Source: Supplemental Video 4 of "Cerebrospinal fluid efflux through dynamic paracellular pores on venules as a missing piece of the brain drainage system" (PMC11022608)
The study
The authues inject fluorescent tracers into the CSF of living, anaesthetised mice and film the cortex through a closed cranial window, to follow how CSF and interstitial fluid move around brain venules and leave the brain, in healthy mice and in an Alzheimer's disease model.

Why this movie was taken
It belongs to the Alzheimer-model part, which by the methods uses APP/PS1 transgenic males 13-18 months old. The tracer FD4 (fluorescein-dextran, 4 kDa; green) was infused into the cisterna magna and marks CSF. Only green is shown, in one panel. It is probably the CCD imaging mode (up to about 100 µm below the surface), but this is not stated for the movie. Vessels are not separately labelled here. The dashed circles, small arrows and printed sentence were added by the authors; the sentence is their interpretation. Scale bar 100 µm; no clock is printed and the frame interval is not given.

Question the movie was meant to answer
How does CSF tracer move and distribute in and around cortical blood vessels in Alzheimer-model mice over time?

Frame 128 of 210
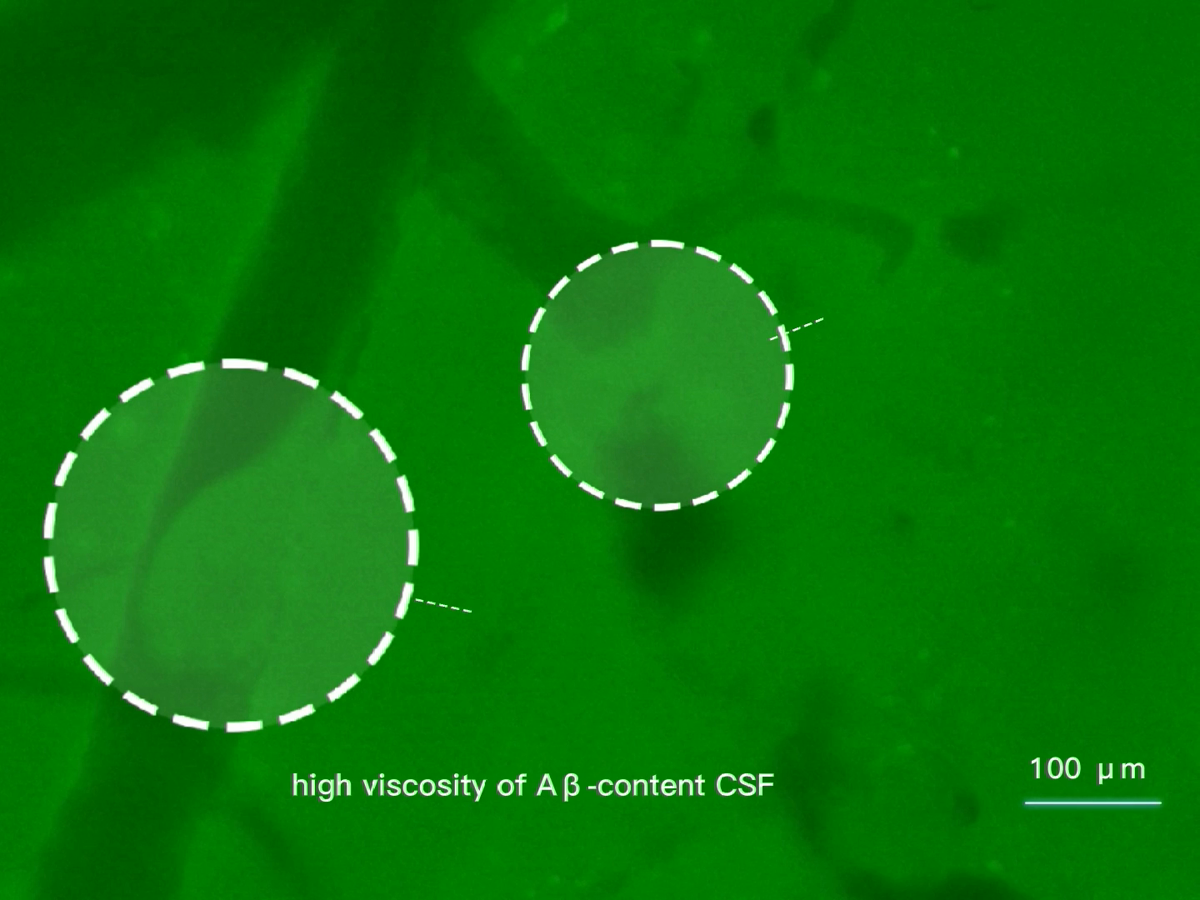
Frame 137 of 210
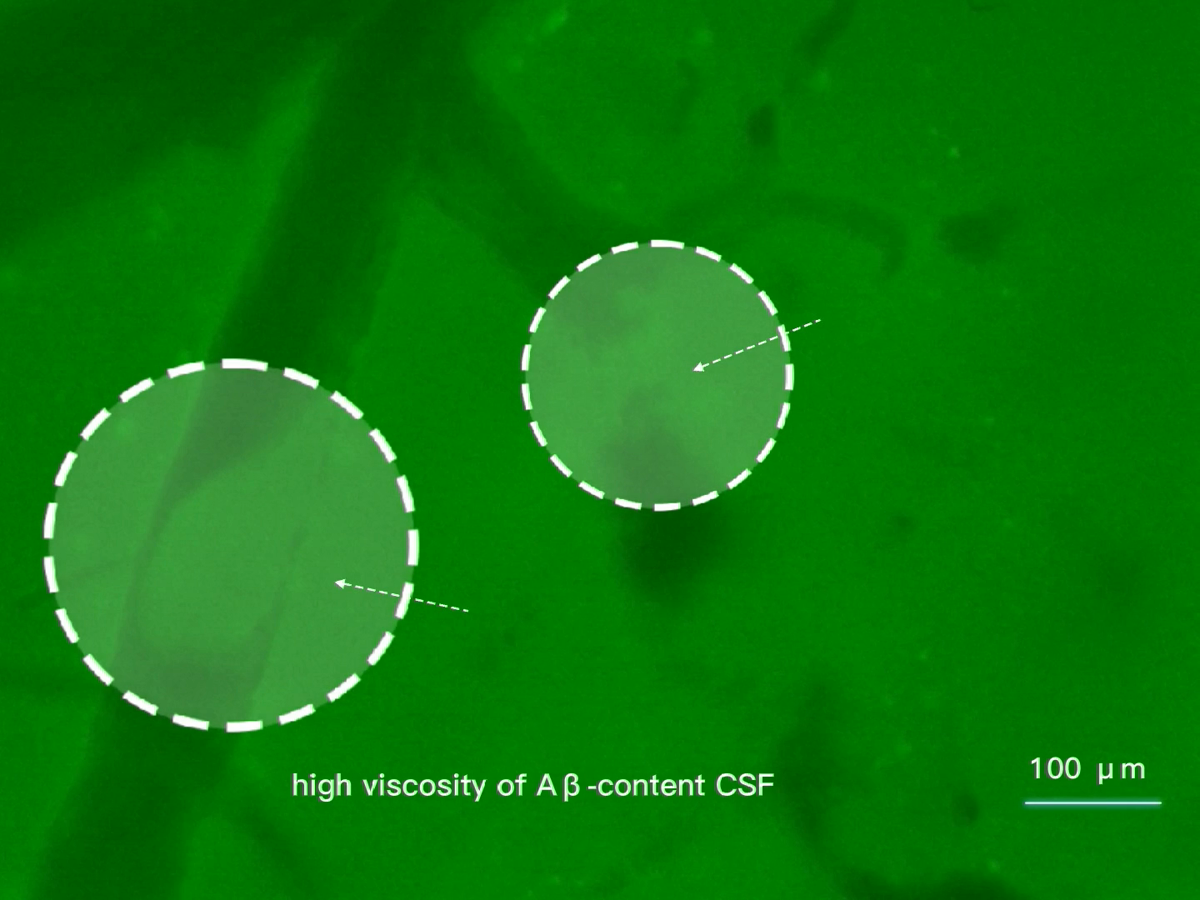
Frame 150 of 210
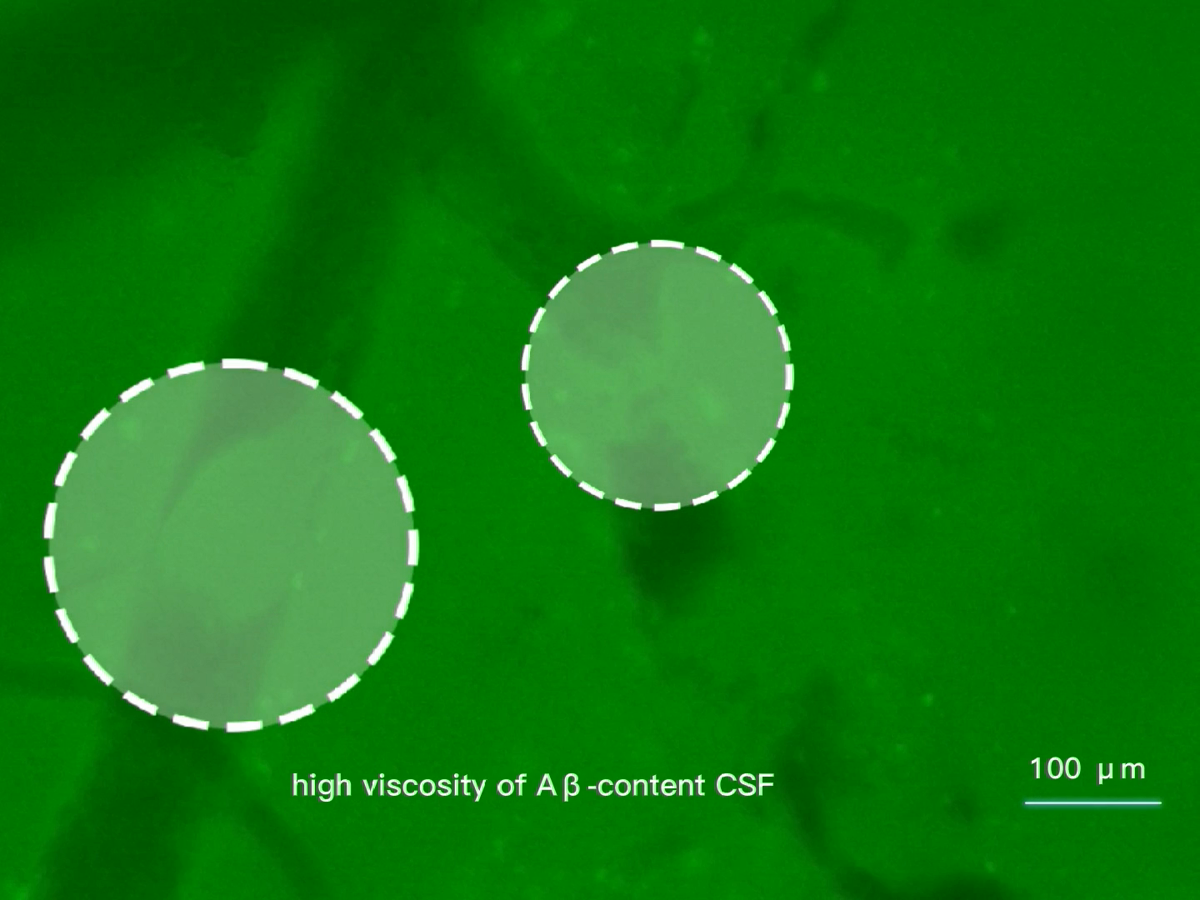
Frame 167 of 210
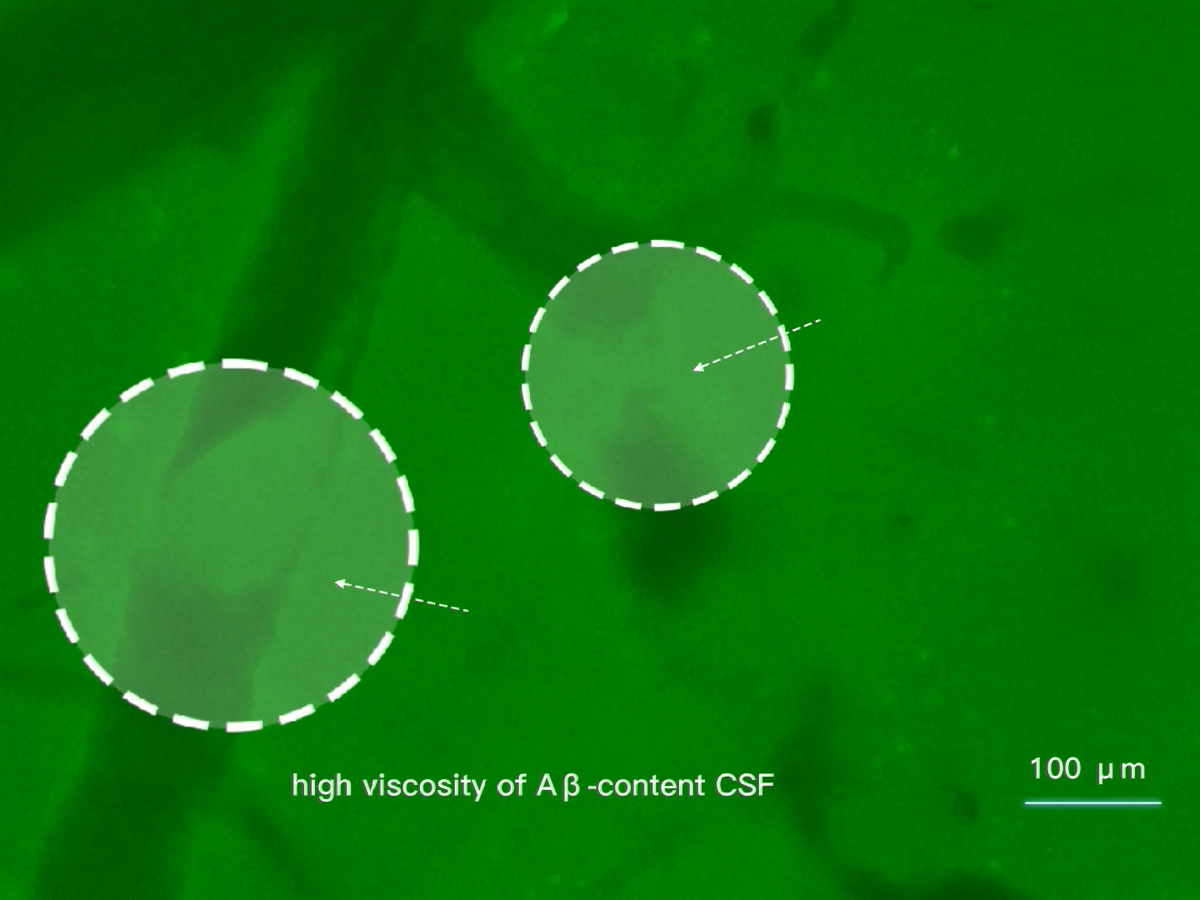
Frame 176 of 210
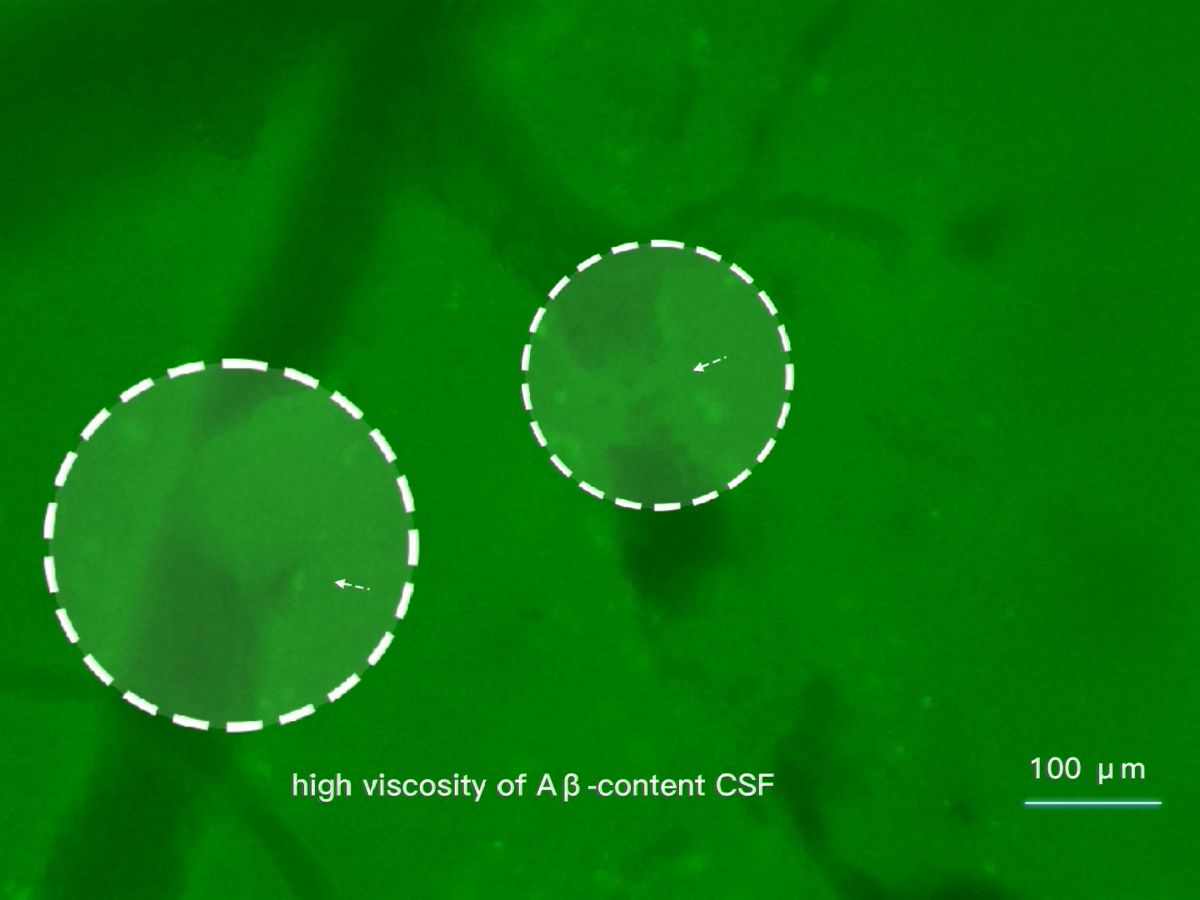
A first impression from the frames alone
Meniscus-like interface shapes suggest an immiscible body such as a gas bubble rather than CSF or plasma. Seen: both borders stay smooth and sharp whenever the venule is in focus, with no visible mixing, and the pocket bulges into the blood at both ends. At frames 162-168 the blood advancing behind it has a broad concave end that leads at the walls and lags in the middle. The pocket also becomes shorter and rounder. Established knowledge: in slow tube flow, a miscible fluid pushed from behind tends to be penetrated along the centre, giving a nose-shaped front that blurs with time. A concave trailing front, thin wall films and rounding suit a body with interfacial tension. Inference: gas from the window or cisterna surgery, or less likely a lipid droplet, would explain the shape better than tracer-bearing CSF and would need no amyloid-related viscosity. The pocket and venule walls blur and sharpen together, which argues against a bubble lying well above the vessel.

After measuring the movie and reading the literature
Clear gap in brain vein: gas not shown
A clear gap drifting through a brain vein in an Alzheimer-model mouse was suspected to be a gas bubble; its rear edge is indeed cupped, but its slanting S-shaped front edge and the similar gaps in a stalled vessel network in another movie fit better with red-cell-free fluid in nearly stopped blood, although no test here settles it.

No plasma dye, reflected light, depth section or clock exists for this movie, so what fills the pocket cannot be proved. What follows separates what is seen from what is inferred.

Seen: the clear pocket is real. It is present in frame 1 before any circle is drawn, and its borders move while the field stays fixed. It is almost still until about frame 118, moves about 70 um up the vessel by frame 165 and another 18-24 um by 168-172, then stops. The first reader's cupped trailing border holds in 25 of the 27 images I tabulated: 15 of 15 while still, by 9-27 um; 4 of 6 in motion, by 4-9 um, the other two being flat; one at frame 168; and 5 of 5 at rest, where it is lopsided. Still edges are as sharp as the vessel wall. The pocket shortens by about a quarter, then lengthens a little. But it does not bulge simply at both ends: averaged over 27 images, the upper border is an oblique S whose in-plane curvature changes sign.

My suspicion that the border turns ragged when moving did not survive a control with the same overlay strength. The change is under a pixel and the upper border changes too.

Inferred: a small, slow bubble should have rounded caps at both ends. The S-shaped end argues against gas, though curvature in depth is unseen, and the cupped rear argues for it. Sharp edges decide nothing, because red cells hardly diffuse and a plasma border also stays sharp.

The other evidence comes from Video 5, also an Alzheimer-model movie. There 3 of 5 traced vessels contain a clear gap with blood on both sides, as bright as tissue and nearly motionless; in Video 6, the same field, 1 of 5 does, and the trunk is full again. The authors mention a temporary disruption of flow. Against a tidy account, one gap and one dark block persist in a branch in Video 6, and Video 5 is not the same field as Video 4.

I think red-cell-free fluid in nearly stopped blood is most likely (about 60%), gas about 12%. I cannot explain why the blood behind leads at the walls. Whether the fluid contains tracer-bearing CSF cannot be told, since pocket and tissue are equally bright (0.98-1.03). High viscosity, as printed on the movie, is not tested either. The paper reports the retention and the disrupted flow but not the border shapes. The claim covers one pocket in one vessel.

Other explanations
GAS BUBBLE (about 12%). For: cupped trailing blood in 25 of 27 images, sharp edges, thin dark strip along the left wall, shortening, bright rim at the upper border late. Against: a bubble this small and slow should have rounded caps at both ends (established knowledge), but the upper border is an oblique S in the average of 27 images; no strong dark refractive outline; brightness matches tissue; a similar bright cap is at a column end in Video 5. Untested: curvature out of the image plane could offset the in-plane sign change.
LIPID DROPLET (about 3%): same shape evidence; no source known.
PALE THROMBUS or cell plug (about 10%): fits the still phase and the strip of blood beside it; less well the roughly 70-95 um travel.
AUTHORS' VIEW, viscous amyloid-rich CSF through a pore (about 8% as stated): pocket no brighter than tissue; no viscosity measurement in the passages read. A CSF share in the fluid is not excluded.
OVERLAY, FOCUS OR DRIFT (about 2% as main cause): pocket visible in frame 1 before the circles; field stable. They may explain the small roughness and width changes in motion. The remainder is unassigned.

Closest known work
Nearest opened: PMC11022608 (source): the same pockets and disrupted flow; differs in reading them as viscous CSF without analysing borders. Left as new: the cupped trailing border with a count, the S-shaped upper border, and the link to gaps in Video 5.
PMC9229591 (opened, passages): red cells settle from diluent and the two are delivered in sequence, with a measurable interface; syringe and microchannel, not a vein.
PMC6082273 (abstract opening only): red-cell aggregation matters at low flow in venules; in vitro.
PMC2033822 (abstract opening only): stasis and intermittent flow in window-chamber venules; plasma gaps not mentioned there.
PMC3074458 (opened; no match for bubble, stasis or plasma).
Boxcar segmentation in failing flow is established knowledge; my searches returned no open paper to test it against, and none on intravital bubble shape.

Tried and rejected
My first draft's claims that the trailing front is flat and ragged in motion were withdrawn: only 2 of 6 moving images are flat, and roughness against a same-wash control differs by less than a pixel, with the upper border changing the same way. Wall roughness was unusable (n=1-3). A check widths (13-37 um) used wide windows with outer columns and were replaced by checks. Upper-front positions right of centre late in the movie are contaminated by the dashed ring. An intermediate-brightness shoulder below the pocket is unexplained. The traced paths in a check were set by hand and run near the wall in part of the trunk, so its counts are approximate. Pocket area and speed per second cannot be given.

